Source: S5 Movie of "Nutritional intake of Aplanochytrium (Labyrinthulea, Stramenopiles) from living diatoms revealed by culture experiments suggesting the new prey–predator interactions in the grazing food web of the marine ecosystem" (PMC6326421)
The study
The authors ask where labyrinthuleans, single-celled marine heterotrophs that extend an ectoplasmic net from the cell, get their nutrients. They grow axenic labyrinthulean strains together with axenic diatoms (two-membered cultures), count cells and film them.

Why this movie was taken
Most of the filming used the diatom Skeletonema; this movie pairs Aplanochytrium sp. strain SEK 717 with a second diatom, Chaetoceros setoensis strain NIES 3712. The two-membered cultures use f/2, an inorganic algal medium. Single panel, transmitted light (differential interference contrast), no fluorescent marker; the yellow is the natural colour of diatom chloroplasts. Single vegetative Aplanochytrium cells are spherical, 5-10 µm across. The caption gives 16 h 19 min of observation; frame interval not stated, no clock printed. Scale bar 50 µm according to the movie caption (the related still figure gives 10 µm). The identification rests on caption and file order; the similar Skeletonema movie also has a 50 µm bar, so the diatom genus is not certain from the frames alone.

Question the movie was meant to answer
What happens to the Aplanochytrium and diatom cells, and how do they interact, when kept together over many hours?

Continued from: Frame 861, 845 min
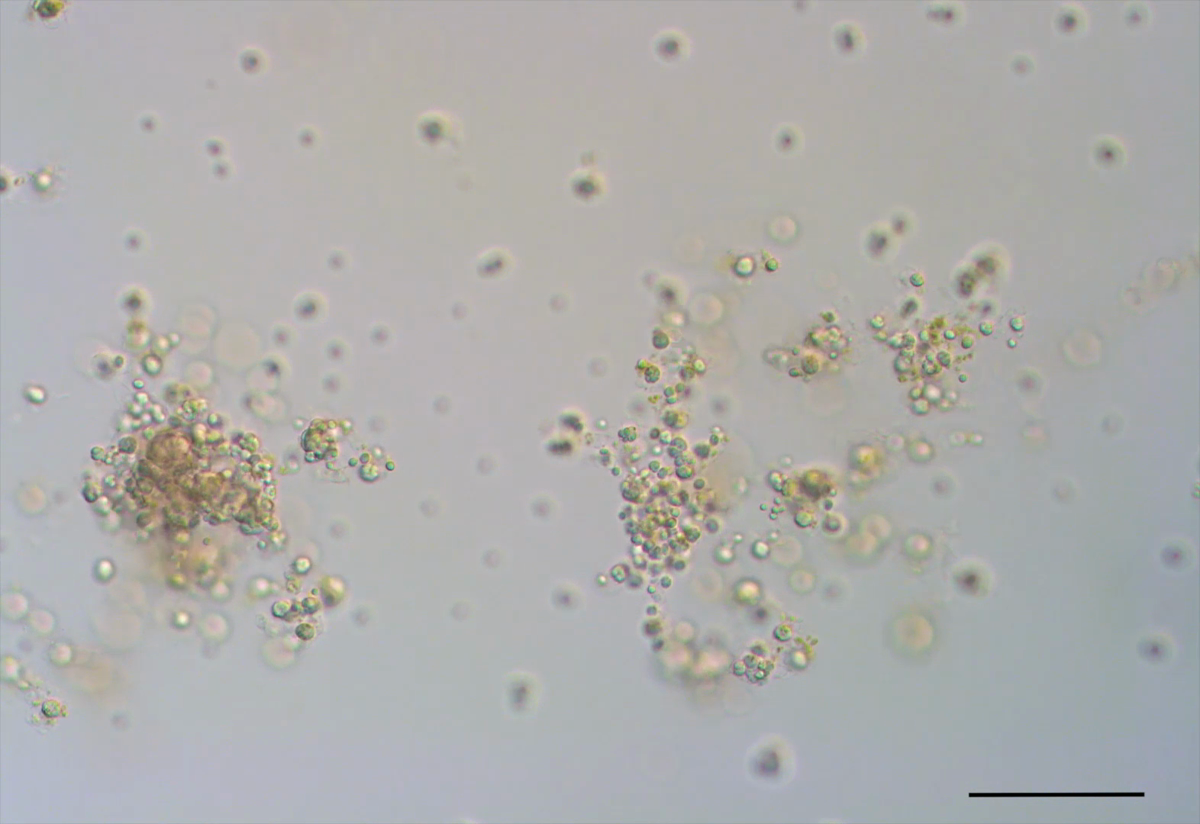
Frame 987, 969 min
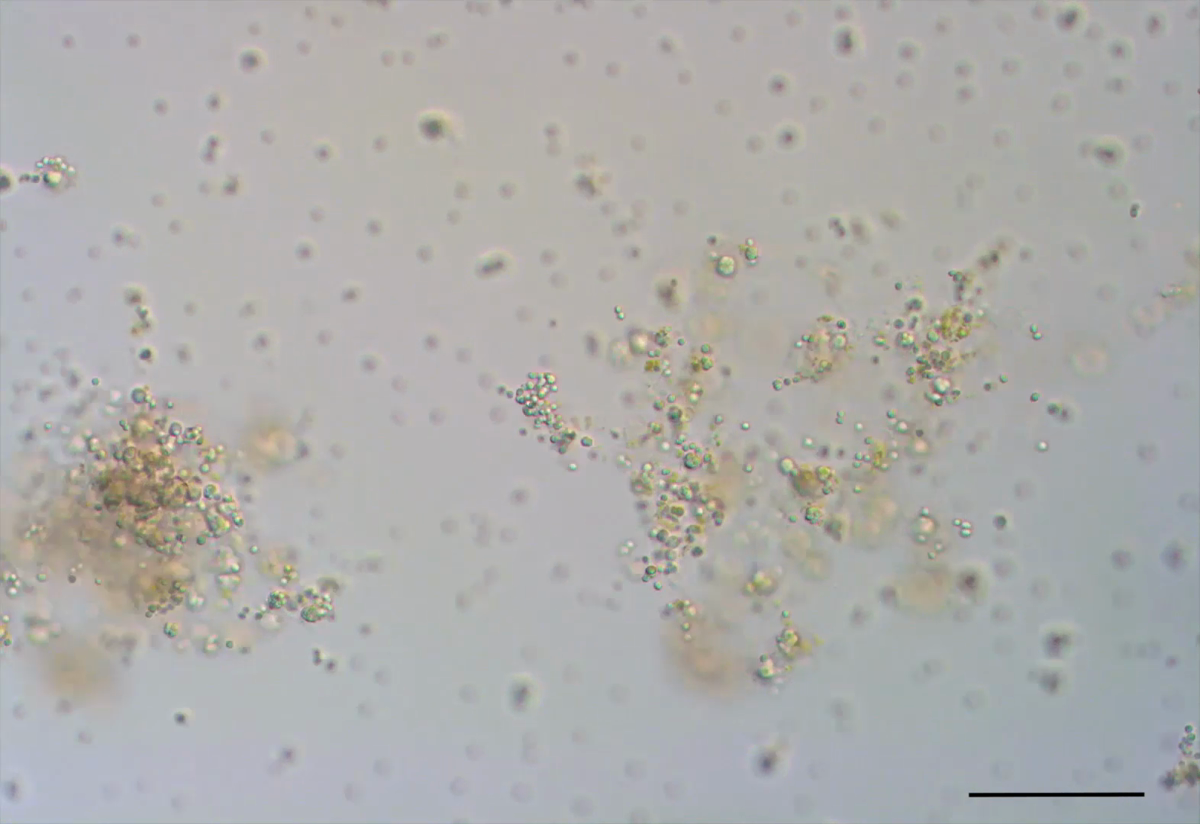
Aplanochytrium is now releasing small cells, probably spores, in large numbers. Beside the left clump, one sphere keeps its outline while compartments appear inside it from about 885 min, becomes a knot of small bodies by 902 and has scattered by about 926 min; a neighbour turns mulberry-like over the same time, and two more single spheres give way to small bodies by about 910 to 922 min. The rosette's partner becomes a knot of small spheres at about 908 min and is largely gone soon after. This is cleavage of one cell into many, as in the related film of aplanospore formation; the exact numbers are not resolved.

On the flank of the central cluster, small spheres stream together from about 877 min and surround a lobed cell as a ring by 893 to 900 min. The group blurs but persists. At about 950 min it, or one just like it, sharpens into a grape-like knot, moves some 30 µm in a few minutes, and settles beside a few dark cells that stay in place. Spores can thus travel as a group.

Bodies in the open water roughly double between 885 and 940 min, while several large solitary cells stay put; many are roughly 3 µm wide, and some may have drifted in. The left clump's large brown bodies break up into granular material and haze, and yellow remains shrink in all groups, by roughly a quarter to a half, partly through defocus.

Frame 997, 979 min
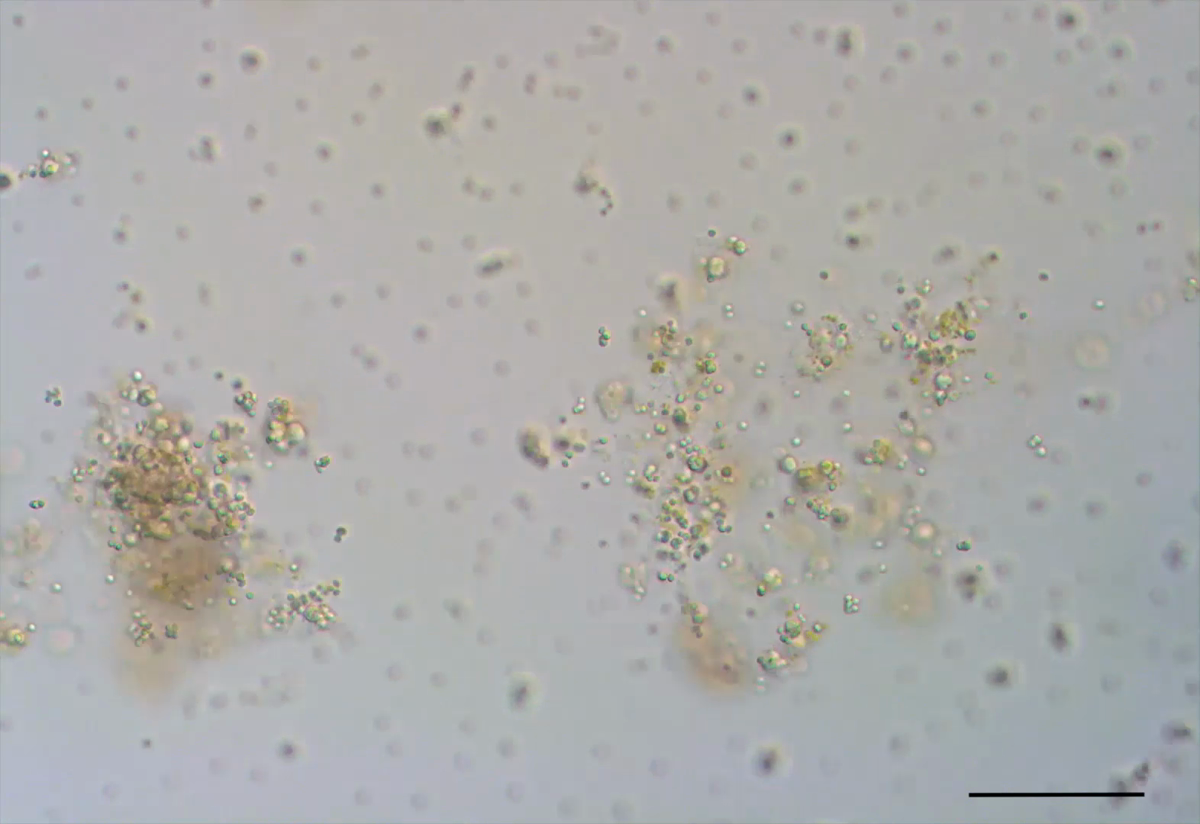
Aplanochytrium is still shedding small cells, and many of them travel in groups before separating. Left of the central cluster, the grape-like knot, with several dozen small spheres at 969 min, opens into a loose ring by 973 and by 977 min has parted into two groups: a loose one of about twenty that shifts toward the central cluster, and a tighter one around the dark cells. At 979 min both are still there as blurred masses, one dark and one pale, so they have probably moved to different depths, one above and one below the focal plane. Only a few cells have clearly scattered singly. Spores moving together on a shared net would fit; settling or a small current could also part them.

Around the left clump, small cells now sit outside the edge as pairs, triplets and tight foursomes. They may be sister spores that have not yet separated, or small cells still dividing; gliding cells that happen to meet would look similar.

Several larger solitary cells stay put, which argues against a current carrying everything. The clump's brown, unfocused material does shift and draw beneath it, so tension or settling is moving that part. Some yellow diatom remains persist in the right-hand groups, so dispersal does not wait for all visible prey pigment to disappear.

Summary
Aplanochytrium turns diatom-fixed carbon into more Aplanochytrium, most probably, by gathering, breaking down, growing, dividing and dispersing. At 0 min pigmented diatom chains are scattered among a few sphere clusters. Up to about 171 min, chains bend, fold and converge on the clusters from several directions, many still pigmented. Ectoplasmic net threads probably pull them, as close-up films from the same study show with Skeletonema, though settling and flow contribute. Between about 179 and 303 min intact diatoms become scarce, leaving yellow bodies and granules, partly in place, presumably through secreted enzymes.

From about 315 to 560 min the aggregates hold nearly still, but well-focused spheres widen by roughly 15 to 20%, about half as much volume again or more, so the quiet phase is a growth phase. The first clear break-up of a cell into small bodies comes at about 604 min, and small bodies leave the left clump from about 607 min. A cell cleaves in place between about 625 and 712 min and its parts separate by about 769. From about 877 min many cells become knots of small bodies. Bodies countable in open water rise from about 20 before 620 min to 30 by 710 and about 95 at 979 min, many of them about 3 µm wide. This is probably spore production, paid for by the diatoms.

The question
The movie answers partly. Aplanochytrium and diatoms gather into mixed clumps (0 to 171 min), intact diatoms largely disappear (by 303 min; compare 0 and 509), and Aplanochytrium then grows (315 to 560) and multiplies (from about 604, massively from 877). Pigmented diatoms are captured, so the cells do not rely only on leaked products or on pale, dead prey. Pigment does not prove those diatoms were alive, however.

Killing and nutrient uptake are not seen, and only a few faint lines may be net threads. Diatom self-lysis, drift out of view and some spores arriving from elsewhere remain possible, and no diatom-only control is shown. The order of events strongly suggests feeding, but does not demonstrate it. The diatom genus rests on the caption.

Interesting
1. Cell break-up begins with a few cells (about 604 to 712 min) and becomes widespread only after about 877 min, while some large solitary cells stay unchanged. Reaching a threshold size, a shared feeding history or a starvation cue could time it. I am fairly confident in the timing, not the cause. Test: stain nuclei, measure the size of single cells until they split, and add fresh diatoms before 600 min or before 850 min.

2. Cells seem to move as linked groups. The rosette, its partner and the left clump shift as if tethered, with a fine line visible for part of the time, and a knot of new small cells travels some 30 µm as one body (950 to 955 min), then parts into two groups. Neighbours might share a net, and perhaps nutrients. Confidence is moderate for tethering, low for sharing. Test: membrane dye, laser cutting, and tracing of labelled diatom carbon.

3. Large brownish bodies become distinct in the left clump (509 to 718 min), the largest shows radiating internal partitions (about 737 to 826 min), and they give way to granules and haze by 979 min. They are more likely enlarged Aplanochytrium cells cleaving into spores, as in the related spore-formation film, than swollen diatom protoplasts. Confidence is low to moderate, because they lie deep in pigmented material. Test: chlorophyll autofluorescence, lipid staining and species-specific FISH.

